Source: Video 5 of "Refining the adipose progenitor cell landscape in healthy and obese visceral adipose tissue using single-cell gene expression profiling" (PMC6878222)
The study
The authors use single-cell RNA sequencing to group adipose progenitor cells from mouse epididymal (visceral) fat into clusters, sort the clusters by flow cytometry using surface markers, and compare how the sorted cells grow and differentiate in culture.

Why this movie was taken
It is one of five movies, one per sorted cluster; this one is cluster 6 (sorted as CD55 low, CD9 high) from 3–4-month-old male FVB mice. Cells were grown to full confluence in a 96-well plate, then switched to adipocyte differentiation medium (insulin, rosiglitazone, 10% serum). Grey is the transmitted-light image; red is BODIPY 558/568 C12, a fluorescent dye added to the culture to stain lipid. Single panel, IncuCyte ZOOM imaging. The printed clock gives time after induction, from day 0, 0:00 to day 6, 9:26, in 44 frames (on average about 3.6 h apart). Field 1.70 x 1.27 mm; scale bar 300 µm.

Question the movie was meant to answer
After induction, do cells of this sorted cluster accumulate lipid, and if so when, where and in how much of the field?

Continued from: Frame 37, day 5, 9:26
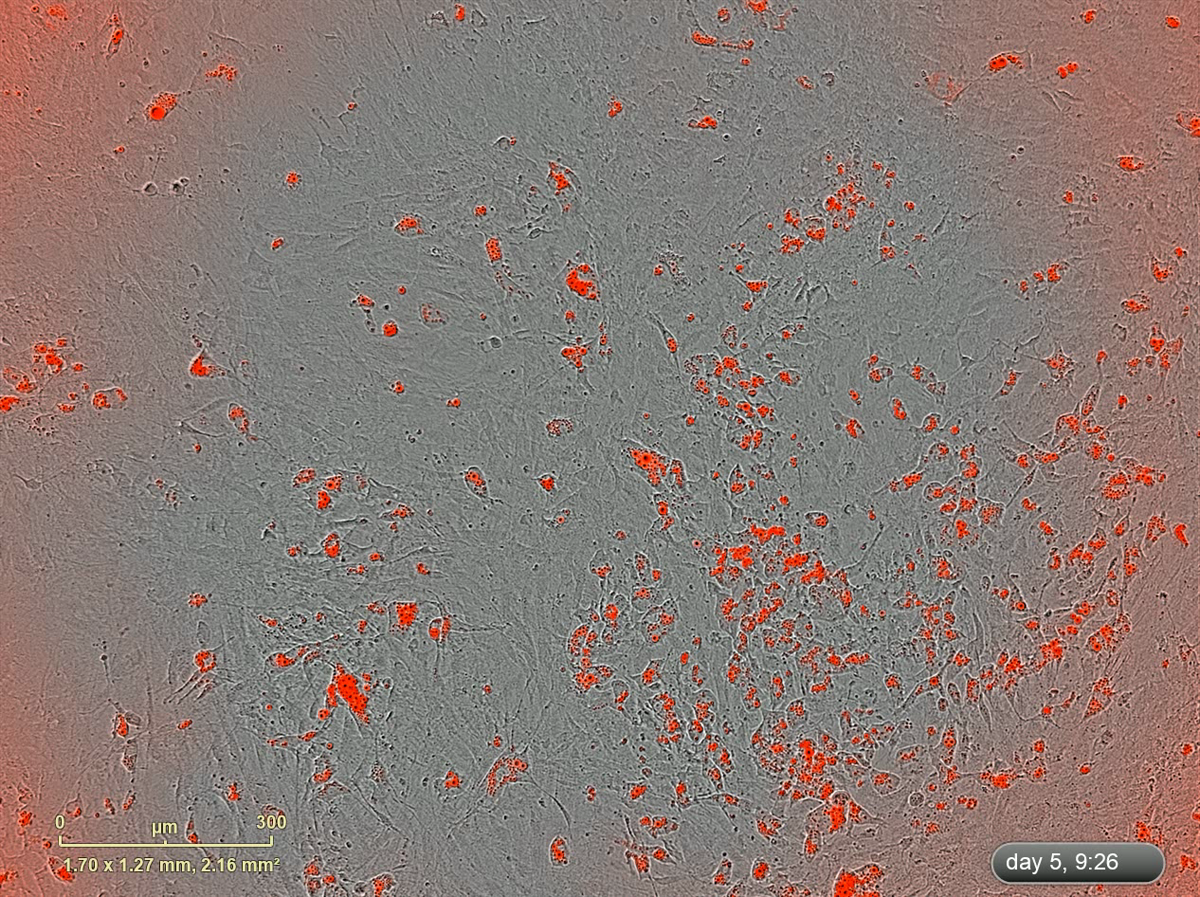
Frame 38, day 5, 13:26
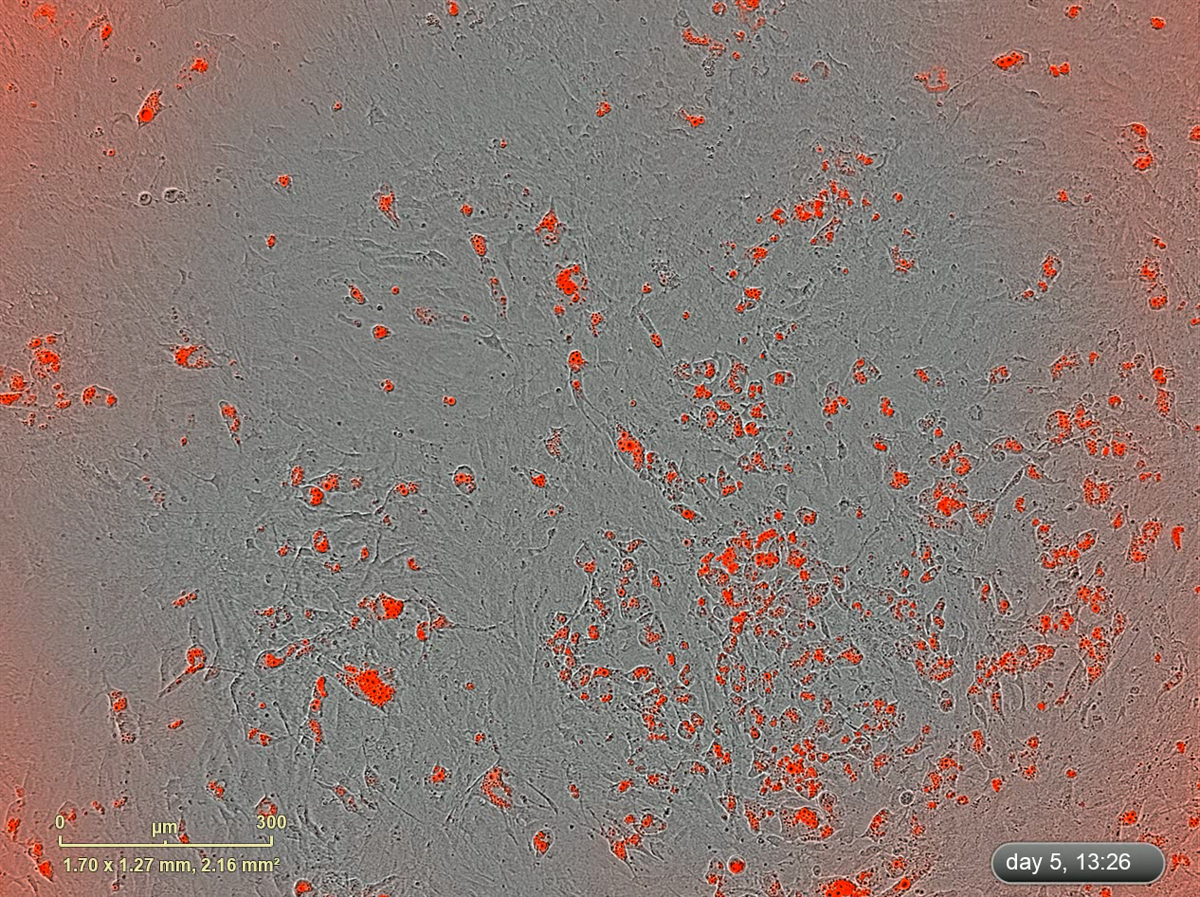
The adipocytes are still moving and regrouping, and many now show their multilocular stores more clearly, without a clear rise in BODIPY-marked lipid. In the lower-right cluster, the dense upper arc loosens into broader cells in which round droplets stand out individually. Crowded cells spreading apart would expose droplets already there; some droplet growth or fusion, or slightly better focus, could add to this. Nearby, the diagonal chain closes into a more continuous band, so loosening and gathering still happen side by side.

The large lower-left responder travels another 45 µm or so relative to its neighbours and widens from a tapered body into a broad, droplet-packed one. Its lipid load does not prevent it from crawling. Near the centre, the angular BODIPY-rich mass stays elongated, with smaller responders lined up behind it.

The two BODIPY-negative round cells at upper left remain round and equally spaced after four hours, making dying or loosely attached cells likelier than newly divided daughters. The surrounding sheet remains mostly unconverted.

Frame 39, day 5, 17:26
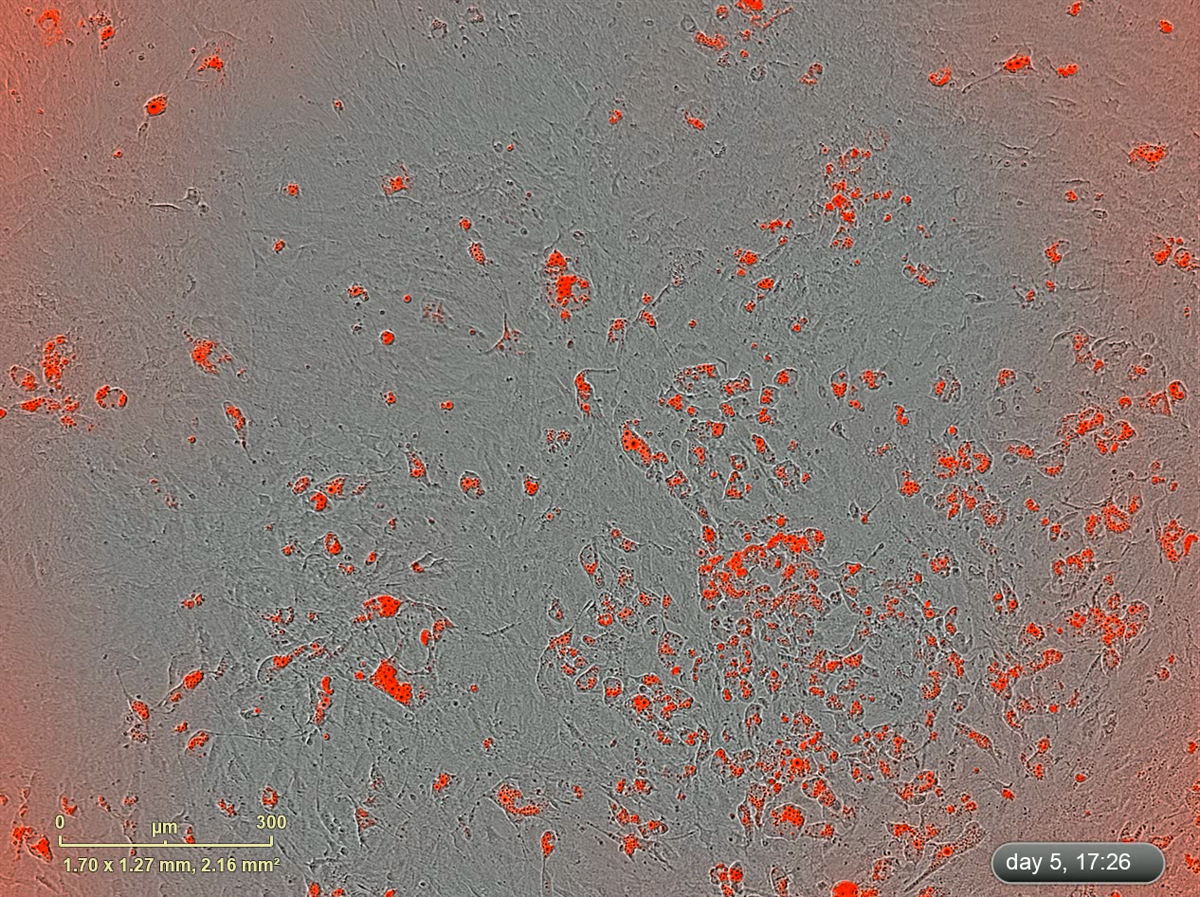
The adipocytes gather and contract while their BODIPY-marked area edges up by another 5–7%, continuing a slow rise since early day 5. The broad cells along the upper edge of the lower-right cluster pull back into a nearly continuous lipid-rich arc, reversing their earlier loosening. The band on the right shortens as nearby adipocytes collect into a rosette. Crawling, cell contacts and actomyosin contraction probably drive this back-and-forth. Close to that rosette, one adipocyte keeps separate droplets around a clear, probably nuclear centre, so it remains multilocular.

The large lower-left responder slows to roughly 20 µm relative to its neighbours and contracts into an angular mass. Its droplets are harder to separate, as crowding would produce. Above the centre, two lipid-bearing cells come together after one crosses roughly 40 µm.

At upper left, both BODIPY-negative round cells are gone, and a branched cell with a long process now lies there. At least one probably spread, so my leaning towards dying cells now looks weaker; post-mitotic flattening or reattachment fits better, though detachment with another cell moving in remains possible.

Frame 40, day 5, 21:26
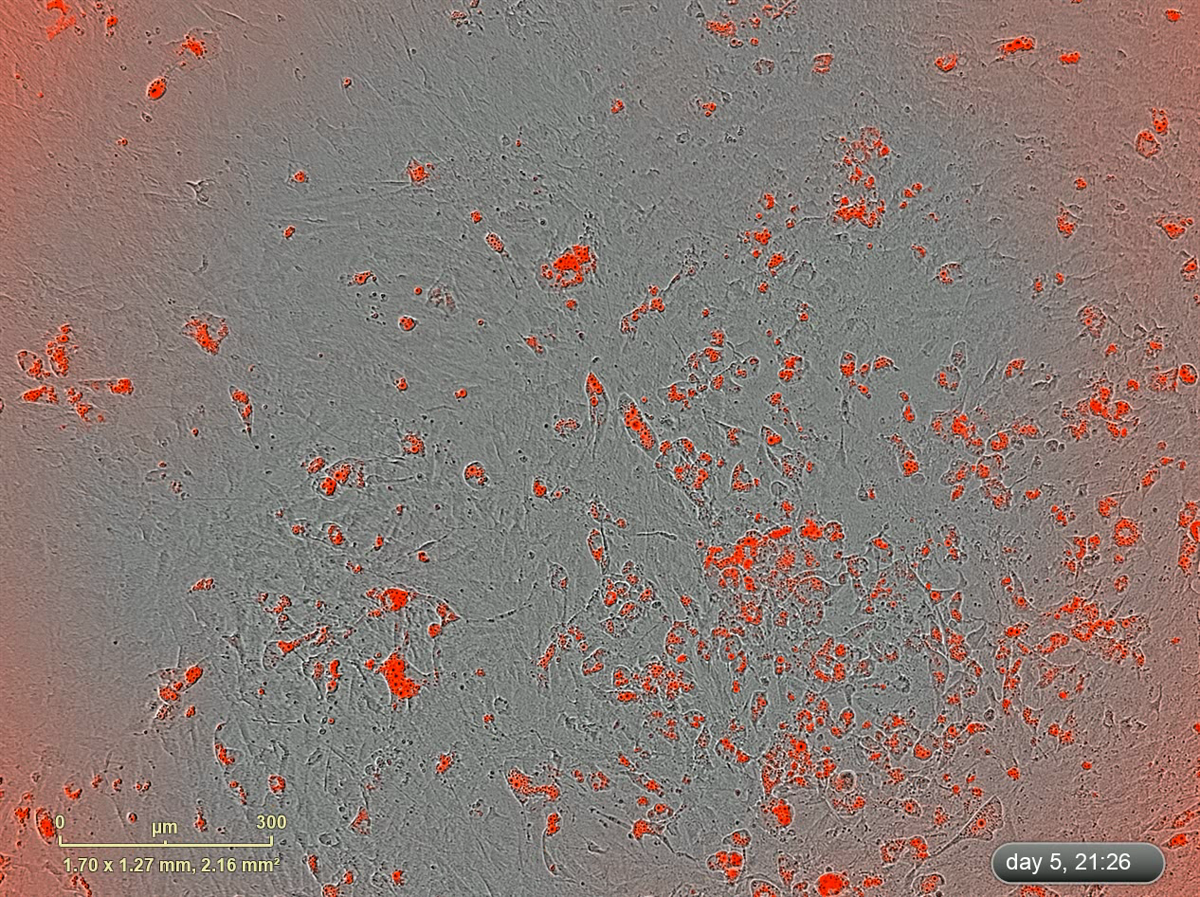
BODIPY-marked storage levels off at its highest so far, about 3.5–4.5% of the field, as the adipocytes move and change shape. The rosette to the right of the main cluster opens into an elongated band, so that gathering was reversible. Nearby, the adipocyte with the clear centre becomes a rounder, nearly complete collar of separate droplets around its probable nucleus. Droplet repositioning fits this change within four hours, though some further storage is possible.

Above the centre, the two lipid-bearing cells that had just met pack into one compact mass; close contact is likelier than fusion, but their boundary is unclear. The large lower-left responder has almost stopped relative to its neighbours, and its droplets are easier to separate as it relaxes from its angular shape.

At upper left, the branched cell retracts its long process, showing that it is alive and active in a sheet that remains mostly unconverted. A close pair of BODIPY-negative round cells near the right-hand band could be recent daughters, but detachment or death is equally possible.

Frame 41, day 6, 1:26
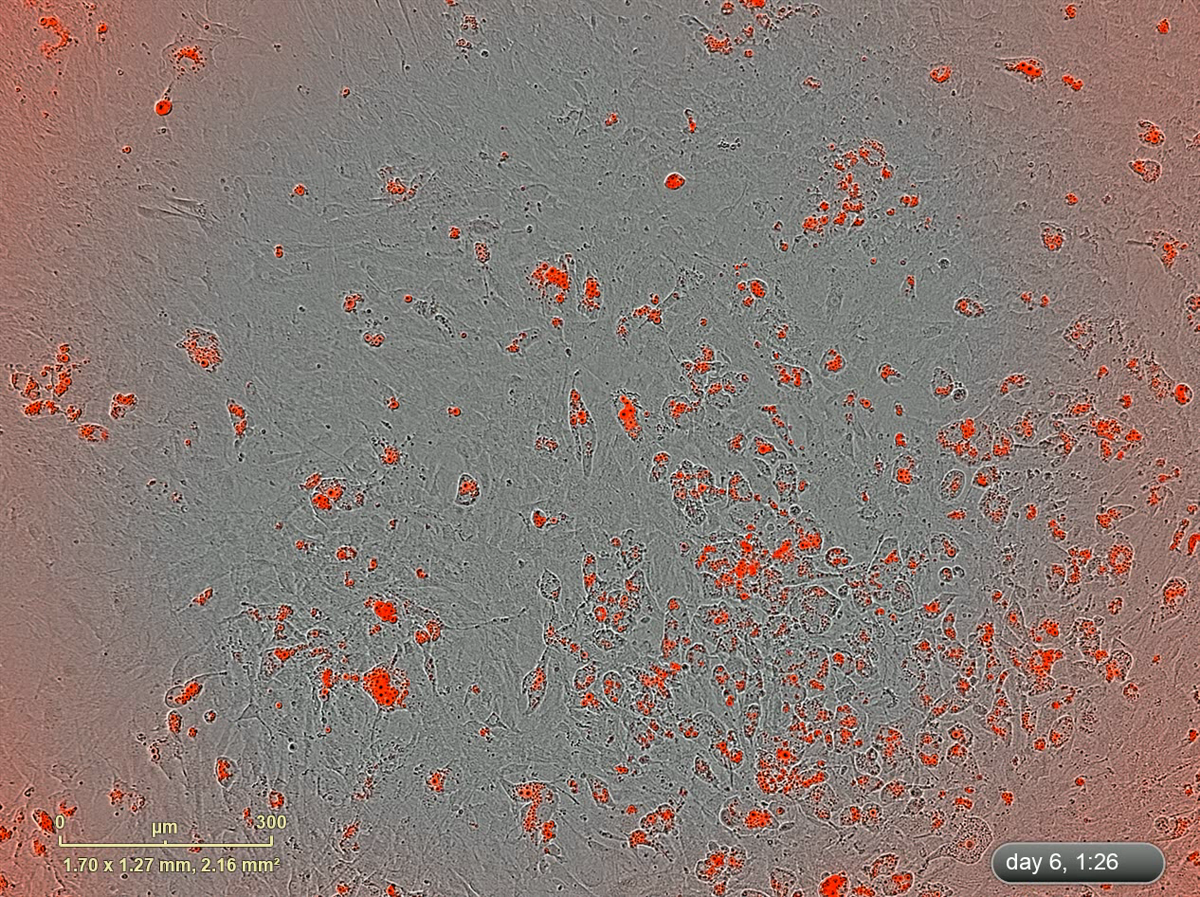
The adipocytes separate and spread again while their BODIPY begins to fall: the marked area drops by about 15% in four hours. Above the centre, the compact mass resolves into two droplet-filled cells with a clear gap between them, which supports temporary contact rather than fusion. The lower-right cluster's dense upper arc and the band to its right also loosen, and more cells show distinct droplets around clear, probably nuclear regions. Spreading thins the signal, and transmitted light is sharper here, so part of this change is optical. Yet dark droplets still crowd cells that BODIPY only partly fills, so lost dye signal is likelier than lost lipid.

The large lower-left responder has almost stopped travelling and becomes rounder, its separate droplets still visible. A smooth, round, BODIPY-rich cell appears in sparse sheet above the centre, where none stood four hours ago. A loosened adipocyte drifting or settling there is likelier than new synthesis. At upper left, the branched cell is replaced by slender processes, probably the same cell spreading, while its sheet remains mostly unconverted.

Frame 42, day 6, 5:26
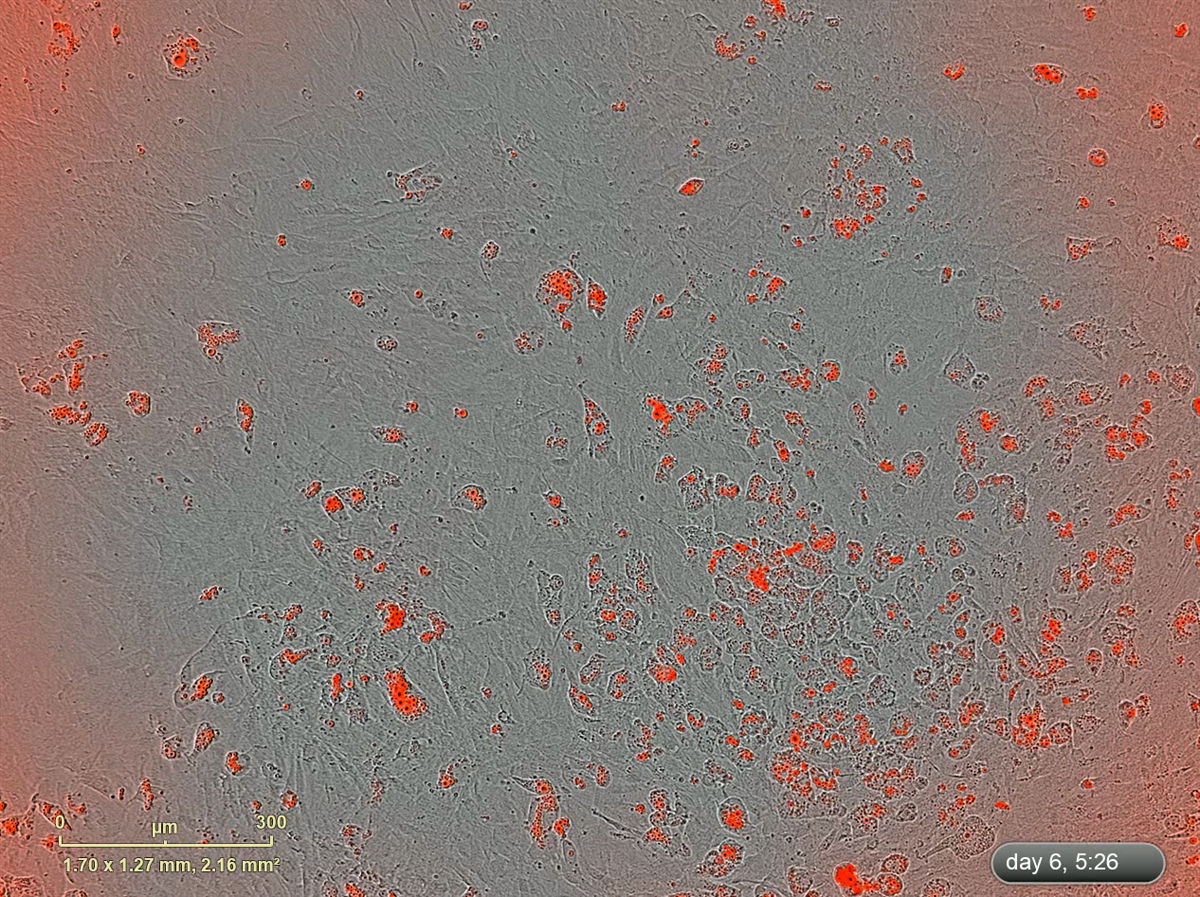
The adipocytes go on losing BODIPY signal, by nearly another fifth, while they spread, contract and regroup. The loss is field-wide, and many cells in the lower-right cluster are now broad and packed with dark granules that carry little dye. A granule-filled cell in the sparse sheet above and left of the centre also loses much of its BODIPY while its granules remain. Over two steps, wells of other clusters have dimmed on the same clock, most strongly cluster 2, so waning or altered dye supply explains this better than lipolysis alone.

The large lower-left responder stretches from a rounded mass into a curved, elongated body while travelling little, so it reshapes around droplets it already holds. Above the centre, the two recently separated cells stay distinct. The larger one gathers its droplets into a collar around a probable nucleus, further supporting contact rather than fusion.

The smooth, round cell in the sparse sheet becomes angular and elongated, which suggests it was alive and is now attaching. In the far upper left, another round BODIPY-rich body, previously tethered to a droplet-filled cell by a thin strand, is gone. A similar body now lies within that cell's outline; overlap or engulfment could explain this. Most of the upper-left sheet remains unconverted.

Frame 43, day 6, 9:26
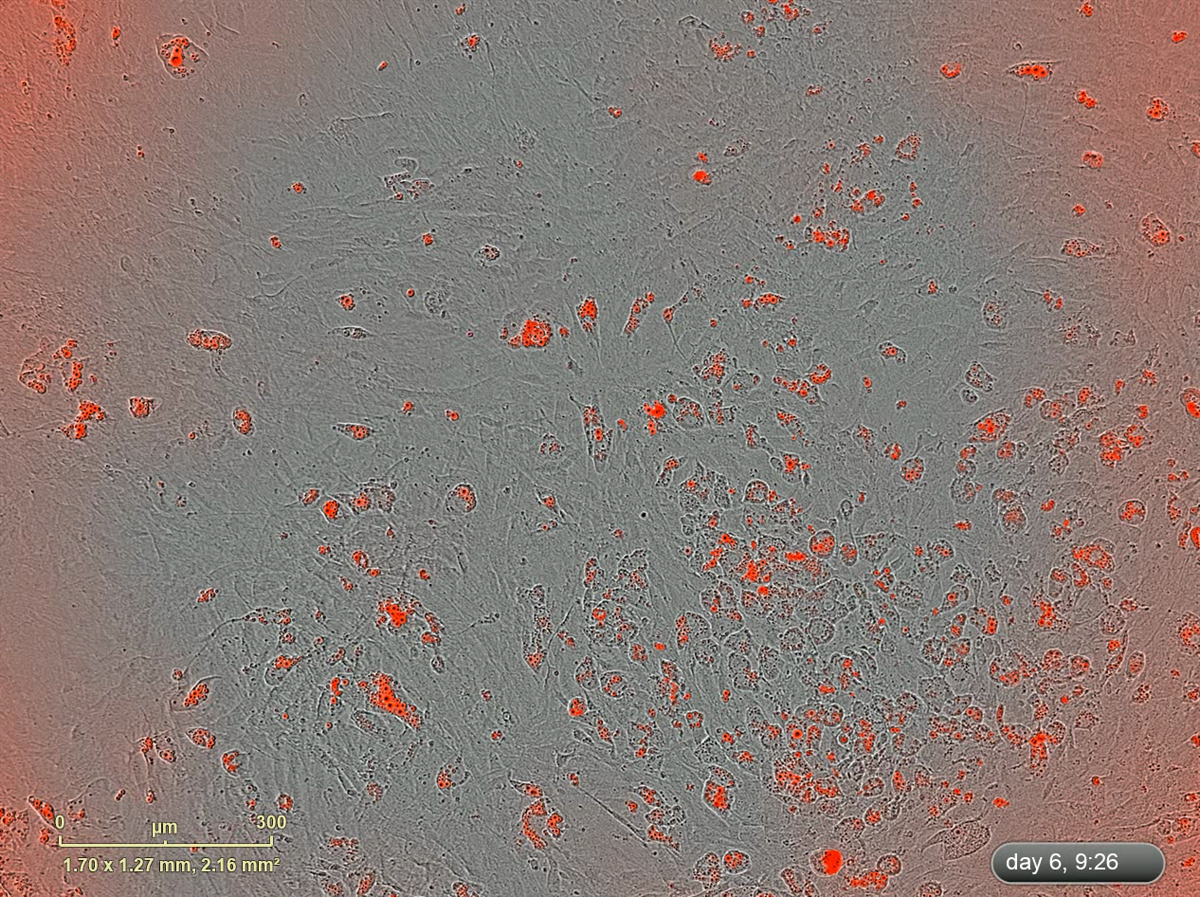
The culture ends as a patchy population of motile, multilocular adipocytes. BODIPY-marked area slips by a further 6%, leaving it about a third below its value twelve hours earlier. The area of dark-granule-filled cells in the lower-right cluster has hardly fallen over those hours, so most of the loss is probably dye signal rather than stored lipid.

The large collared cell above the centre moves roughly 70 µm and contracts into a compact, BODIPY-rich mass trailing a few droplets. Actomyosin contraction probably crowds its existing lipid together, so its collar was a temporary arrangement. The large lower-left responder straightens and broadens into a tapered body. At the bottom, an irregular BODIPY-rich mass becomes smooth and round; loosening or death could both explain this. The angular cell in the sparse sheet is compact and round again, so my inference that it was attaching was premature.

Across the movie, this cluster does store lipid, visibly from about 37 hours. Adipocytes concentrate at lower right, while much of the upper-left sheet stays unconverted. The shared medium favours mixed competence or local cues, though BODIPY-poor granular cells mean dye alone probably understates conversion.

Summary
Insulin and rosiglitazone push these visceral fat progenitors toward the adipocyte fate, rosiglitazone by activating PPARγ. Committed cells then esterify fatty acids into triglyceride, and BODIPY C12 marks part of that lipid. At induction the cells were a flat, aligned, confluent sheet with only stray BODIPY specks. They stored no BODIPY-visible lipid for about 37 hours, probably while building the adipogenic machinery. From about day 1, 13:26, a few cells gained puncta, while many others became compact or branched. Over the 14.5 hours to day 3, 0:00, positive patches rose from about 80 to 270, too fast for division alone, so most were newly converting progenitors. They also filled with separate droplets. BODIPY dipped by about a sixth late on day 3, recovered on day 4, and climbed to a peak at day 5, 17:26–21:26. It then fell by about a third by day 6, 9:26, while dark granules, probably droplets, stayed. Throughout, adipocytes crawled, contracted, spread and regrouped. They ended multilocular and patchy, dense in one region, while much of the aligned upper-left sheet stayed unconverted.

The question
Yes, cells of this cluster accumulate lipid. Day 0, 0:00 shows essentially none. The first weak puncta come at about day 1, 13:26, sparse positive cells are clear at day 2, 5:26, and recruitment is widespread by day 3. At day 3, 0:00 BODIPY covers about 2% of the field, at the day 5 peak about 3.5–4.5%, and at the end 2.4–3%, depending on how background is removed. The lower-right quarter of the field holds about half of it; the rest is scattered, and the upper-left sheet is sparse. The movie answers whether and where clearly, and when to within hours. It answers how much only partly, because of edge haze, BODIPY-poor granular cells and the single field. In the other clusters' movies, measured the same way, coverage peaks near 6% for clusters 2 and 4 and 1.6% for clusters 1 and 5. One field per cluster, with different time courses, cannot establish a ranking.

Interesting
1. Conversion was patchy in shared medium. The sort may contain progenitors of differing competence, or neighbours may promote or block conversion. Patchiness is certain; its cause is open. Clonal barcoding, re-sorting before induction, and mixing labelled cells at set densities would separate these.

2. Lipid-filled cells kept moving. The large lower-left responder travelled roughly 100 µm in eight hours on day 4 and tens of micrometres in several later steps, and clusters formed and loosened. Early adipocytes may retain progenitor motility. I am confident of movement, less so that it is all active crawling. Nuclear tracking with perilipin and actin reporters, with and without myosin inhibition, would test this.

3. BODIPY fell by about a third over the last twelve hours, while granule-filled cells in the densest cluster covered almost the same area. Wells of clusters 2 and 4 also dimmed on the same clock, by about 39% and 11%, so shared dye supply, medium or imaging is a likely contributor. Lipolysis, or a switch from fatty acid uptake to synthesis from glucose, could add to it. I am fairly confident that BODIPY understates lipid at the end, and so that its late fall should not be read as delipidation. Endpoint staining with a second neutral lipid dye, fresh BODIPY C12 and labelled glucose tracing would distinguish these.

